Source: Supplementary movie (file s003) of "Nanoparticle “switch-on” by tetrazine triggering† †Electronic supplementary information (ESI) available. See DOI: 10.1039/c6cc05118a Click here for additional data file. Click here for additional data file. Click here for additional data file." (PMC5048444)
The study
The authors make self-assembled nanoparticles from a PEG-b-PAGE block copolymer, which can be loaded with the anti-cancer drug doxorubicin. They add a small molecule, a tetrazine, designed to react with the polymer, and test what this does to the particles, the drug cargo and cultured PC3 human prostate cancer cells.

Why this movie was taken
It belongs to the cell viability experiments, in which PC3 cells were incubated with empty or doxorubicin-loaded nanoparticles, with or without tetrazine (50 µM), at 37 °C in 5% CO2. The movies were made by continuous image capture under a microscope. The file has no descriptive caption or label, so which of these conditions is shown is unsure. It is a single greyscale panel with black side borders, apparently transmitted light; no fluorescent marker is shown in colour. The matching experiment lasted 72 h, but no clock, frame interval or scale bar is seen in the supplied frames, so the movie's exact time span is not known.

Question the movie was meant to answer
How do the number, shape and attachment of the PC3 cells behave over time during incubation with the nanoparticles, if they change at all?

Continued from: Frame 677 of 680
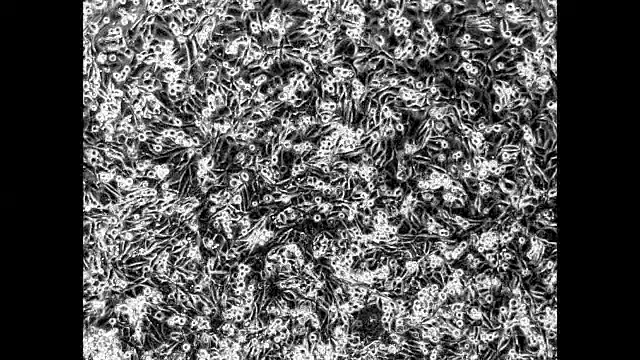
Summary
Adhesions and actin-driven crawling keep spread PC3 cells on the surface as a shifting, near-confluent layer, while rounded cells with weak hold are carried among or above them. Frame 1 is too compressed to serve as a fair baseline; by frame 31 the mesh is readable. Cells pack into narrower, parallel spindles by frames 111–241, probably through migration and crowding, perhaps with division. Streams, fans and rosettes then form and dissolve. Movement is greatest around frames 151–231 and then falls steadily to the end: the correlation between successive pictures rises from about 0.45 to 0.81 across the whole field, with no loss of sharpness. Neighbours cover some openings, as at frames 191–213 and 301, but one in the lower part, beside a large round cell at frames 61–71, is never closed. Some clumps gather and separate, so their contacts are probably weak; others last. Division is well supported near frames 131 and 191; local death, near frame 677, is only suggested. The layer never detaches as a whole. There is no clock; the movie holds 68 pictures for ten frames each, about one an hour if it spans 72 h.

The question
The movie answers partly. For attachment it is clear: spread cells cover most of the surface from frame 31 to frame 677, with no mass detachment. For shape, cells become narrower and more aligned up to about frame 241 and then stay so overall while local patterns change. Strongly bright area roughly doubles by about frame 400 and then holds, but contrast changes and overlap prevent reading this as more rounding. Number is not answered, because dense cells cannot be counted. The paper's other movie, also without a label, is a useful contrast: that dense layer is less aligned throughout, and by its end most visible cells are round rings with few spindles left. The conditions probably differ in toxicity, with this movie the milder one, but which particles, drug or tetrazine each received cannot be told from the pictures.

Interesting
1. One large cell beside the central clumps stayed round from the first readable pictures until a touching pair replaced it at frame 191. The pair then stayed together and round to at least frame 571, about 40 hours if the movie spans 72 h. It may have been delayed in mitosis and left failing daughters; PC3 cells are p53-null and doxorubicin only partly drives them into apoptosis (PMC9184497). The division is fairly sure, its cause is not, since a weakly anchored cell could also stay round. Histone-labelled live imaging at known intervals, with and without drug, would test this.

2. The layer slowed steadily after about frame 240 while staying attached. Crowding is the likeliest cause, since density lowers cell speed in other monolayers (PMC5990758), but spent medium or drug stress would do the same. The slowing is well supported, its cause is a guess. Refreshing the medium, or scratching the layer late, would show whether the cells can still move.

3. The lower opening stayed bare for most of the movie while others closed, including a separate one nearer the bottom edge. Local substrate damage, residue or repeated cell loss could keep it bare. Its persistence is sure, its cause is not. Matrix staining and single-cell tracking would separate these. Rounded cells above the layer may likewise be viable but weakly anchored; annexin V and propidium iodide imaging, then replating them, would test it.

